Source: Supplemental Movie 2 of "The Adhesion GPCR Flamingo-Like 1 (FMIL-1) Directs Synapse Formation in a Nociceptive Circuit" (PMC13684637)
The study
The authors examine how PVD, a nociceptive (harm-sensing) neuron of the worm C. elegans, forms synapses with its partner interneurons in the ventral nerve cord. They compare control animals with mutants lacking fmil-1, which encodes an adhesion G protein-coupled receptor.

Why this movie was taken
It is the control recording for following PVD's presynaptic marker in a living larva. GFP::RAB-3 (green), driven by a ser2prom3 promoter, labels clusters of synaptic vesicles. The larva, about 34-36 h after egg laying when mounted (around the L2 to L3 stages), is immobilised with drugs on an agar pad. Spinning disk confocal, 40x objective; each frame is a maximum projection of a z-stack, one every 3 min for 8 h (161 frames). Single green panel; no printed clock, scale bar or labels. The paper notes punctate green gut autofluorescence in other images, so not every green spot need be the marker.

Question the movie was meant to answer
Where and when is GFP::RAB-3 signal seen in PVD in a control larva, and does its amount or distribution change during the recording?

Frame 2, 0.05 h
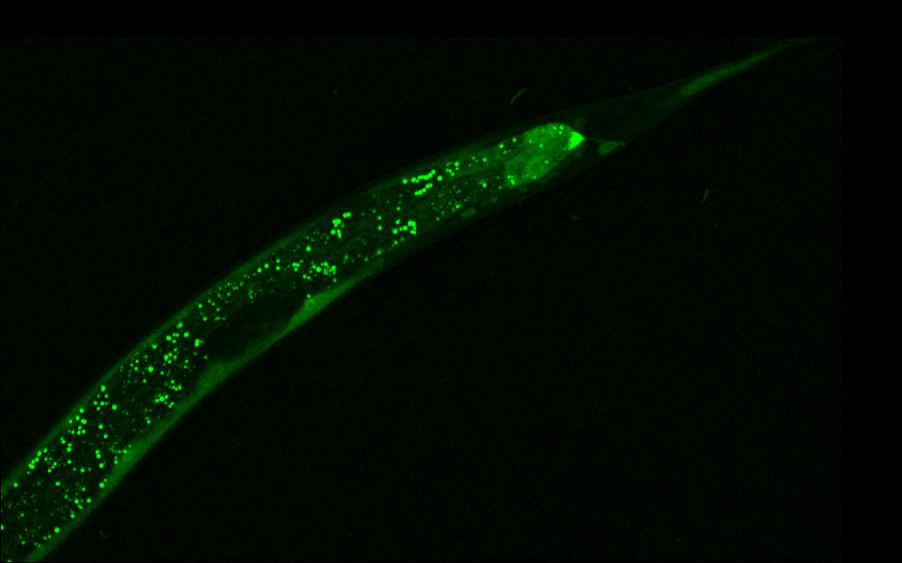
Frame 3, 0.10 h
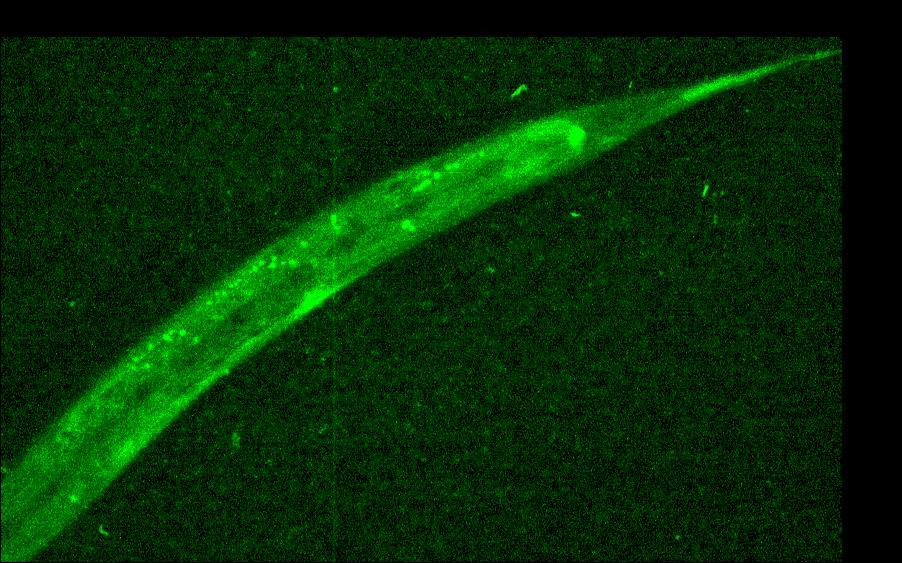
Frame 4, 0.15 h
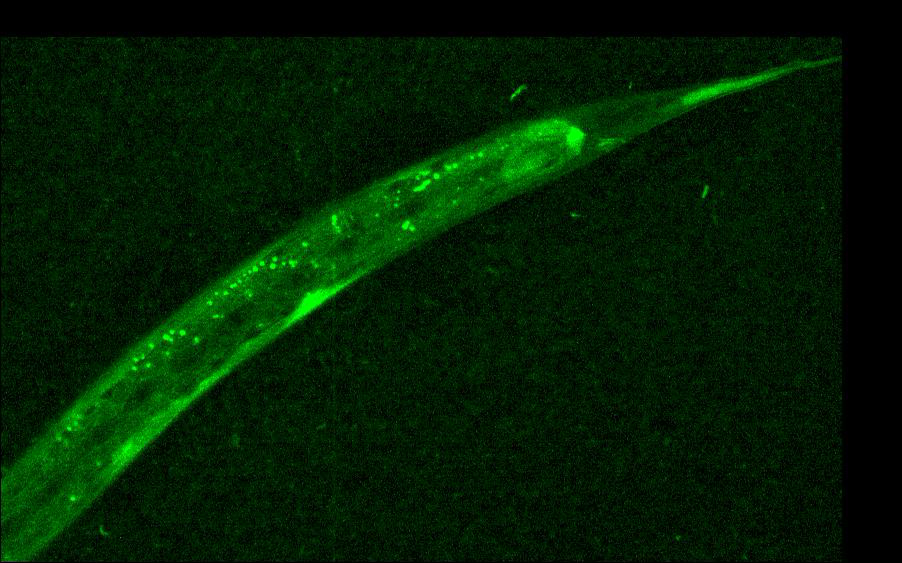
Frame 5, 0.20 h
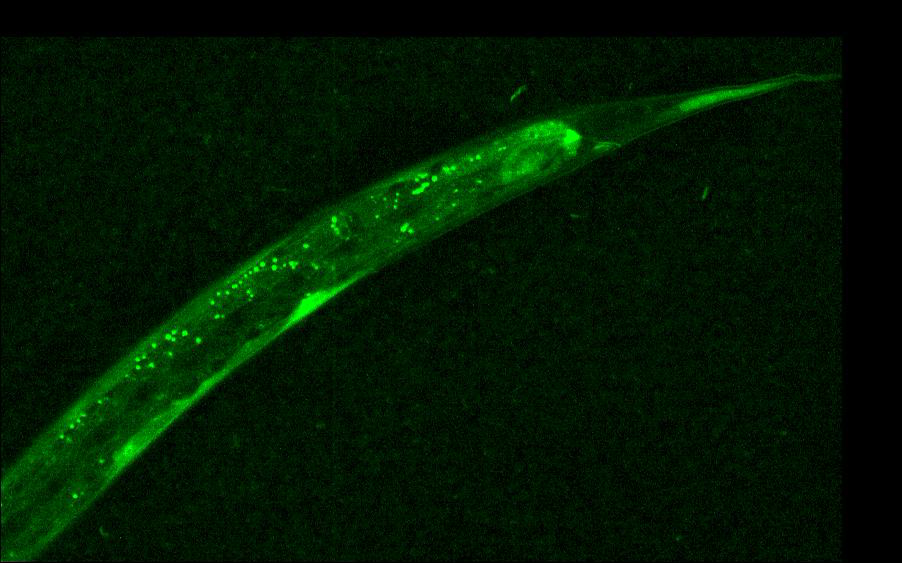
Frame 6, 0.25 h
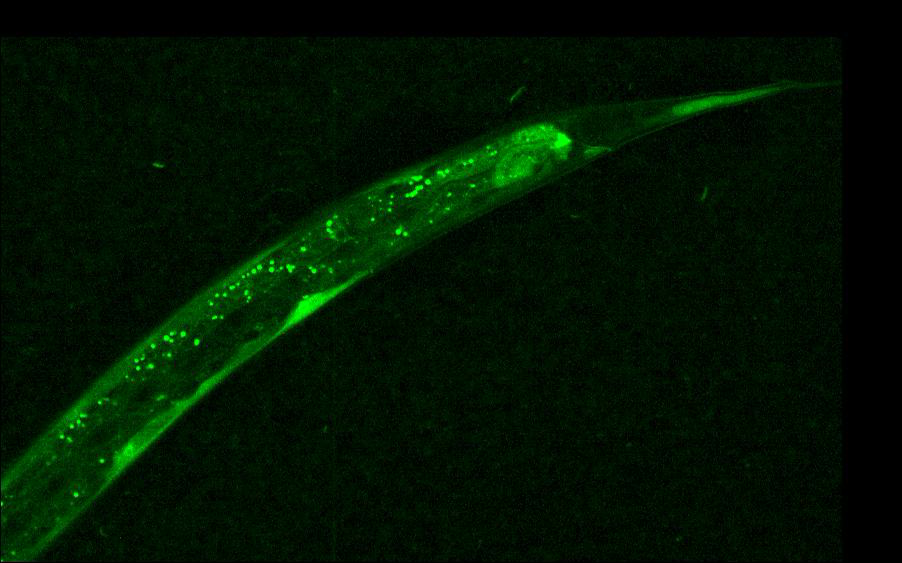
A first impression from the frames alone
The vesicle row appears quickly as several beads, starting at its rear end and then filling toward the head. The 0.05 h and 0.70 h views show the gut in a similarly sharp state with similar granule groups. No ventral beads are resolved at 0.05 h, but a short line is present by 0.60 to 0.70 h. Beads beside the swelling become clear only by about 1.35 to 1.80 h. The rear limit of the row then stays nearly fixed. The companion membrane recording, as described in the notes, places the row on PVD's axon. My inference is that sites nearest the axon's entry to the cord capture vesicles first, and that several sites cross detection together rather than being added one at a time. Early flank glow could have hidden faint beads, so the true start could be earlier.

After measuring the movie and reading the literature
Synapse beads light up roughly rear to front
In one control worm larva, vesicle clusters along a harm-sensing neuron's axon became visible first near where the axon enters the nerve cord and then, with a few exceptions, progressively toward the head over about an hour and a half; why is untested.

What is missing comes first. There is one control animal, no raw z-stack, no active-zone marker, and the paper's Figure 4, which shows this experiment, could not be opened. The one other animal, an fmil-1 mutant, gives a mixed answer.

PVD is a harm-sensing neuron whose axon drops into the worm's ventral cord and turns toward the head. The first reader thought its vesicle clusters light up at the rear first. In this animal that is so. After straightening the cord, no beads are seen in frames 1-2 although the gut is as sharp as later. Two appear at frames 10-11 near the rear. Of 15 peaks, 11 were bright enough to time. Their rise runs from frame 11 at x 245 to frame 43 at x 120, and position predicts it with rho -0.95. Each bead scaled to its own plateau keeps its own timing, and so do the six dimmer beads.

The order is not strict. Three beads trail a more forward neighbour, and a dim excluded one at x 183 rises early. Brightness also correlates with timing (-0.67). Artificial spots planted under the cord glow were recovered in only 29 of 45 tests, so faint early beads at x 139-155 cannot be excluded.

The same animal's membrane channel confirms that the row lies on PVD's axon. At frames 31-37 the axon usually reads as reaching x 105-117 with the foremost bead at x 153-158, but only 5 or 6 of 9 settings give so large a lead, and a lower bead threshold shrinks it. Earlier than frame 30 the axon is too faint to place. Its membrane signal brightens with no gradient along the cord.

So the order is seen; its cause is not. A delay behind a growing tip, new reporter reaching near sites first, and sites capturing vesicles in turn all remain open. The reader's capture idea is one of the three. 'Several together' fits 4 of 11 beads.

In the mutant, 8 of 9 peaks rise; position does not predict the 25% time (rho about 0.2) but does the 50% time (about 0.8). A display change near frame 48 and possible gut granules at the two rearmost spots limit this.

The paper counts puncta over time and likens PVD to its relative PDE, with no order stated in the passages read. The nearest paper opened is a review citing live RAB-3 imaging behind a worm growth cone; the primary paper could not be opened. What remains new is a bead-by-bead order in one PVD axon: a new case of a known kind.

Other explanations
1) Outgrowth with a fixed delay (0.35). For: the axon is growing at this stage (paper text); apparent membrane front moves 187 to 105 px over frames 16-34, about 4.6 px/frame vs 3.9 for beads. Against: before frame 30 that front is barely above cord autofluorescence (11-13 vs 7) and jumps with settings (x 119-198 at frame 25); binned membrane signal shows no gradient in rise time (25% at frames 36-40 in all 6 bins); axon reach changes little over frames 34-43 while beads advance. 2) Reporter filling: newly made GFP::RAB-3 supplies near sites first (0.3). For: PVD soma mCherry only becomes recognisable around frames 17-24. Against: the membrane marker shows no such gradient, though a different cargo can differ. 3) Proximal-first capture or site maturation (0.25). Compatible with the order; no direct evidence. 4) Glow or brightness detection artefact (0.05). For: 16 of 45 injected spots fell below 20 units, brightness correlates with t50. Against: normalised curves and dim-bead subset. 5) Focus or display change (0.05): can shift the first onsets (frames 3-14), not the order after frame 15.

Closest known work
Nearest paper opened: the review PMC10527734, which reports that Lipton et al. 2018 imaged RAB-3 and active-zone proteins live in C. elegans in the area behind a growth cone and found different trafficking kinetics. Same: worm, RAB-3, assembly behind an advancing axon tip. Left as new: bead-by-bead onset order in PVD, one animal. The primary paper, PMC6179448 (Lipton, Maeder, Shen 2018, Cell Reports), was tried and is not in the open collection, so I cannot say it lacks an onset order; that it concerns PDE is background knowledge and implied by the source paper. PMC10988239 (opened): review of presynaptic cargo transport and capture, general. PMC3103415 (not opened; abstract): vesicle and active-zone precursors recruited to the same site often within minutes.

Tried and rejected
Beads all rising together, merely crossing threshold by brightness: disfavoured, though brightness does correlate with t50. Beads hidden by glow: only partly excluded (29 of 45 injected spots recovered at 20 units or more). First cord tracing followed gut granules past the axon bend; corrected. Bead identities after frame 75 not used (worm moved). Mutant straightening failed after frame 75; frames 28-74 used. Red 'soma' curve before frame 17 is gut granules and not used. My earlier wording 'strict order', 'mostly recovered' and 'a quarter of the axon behind the tip' is withdrawn. Px not converted: no scale bar.

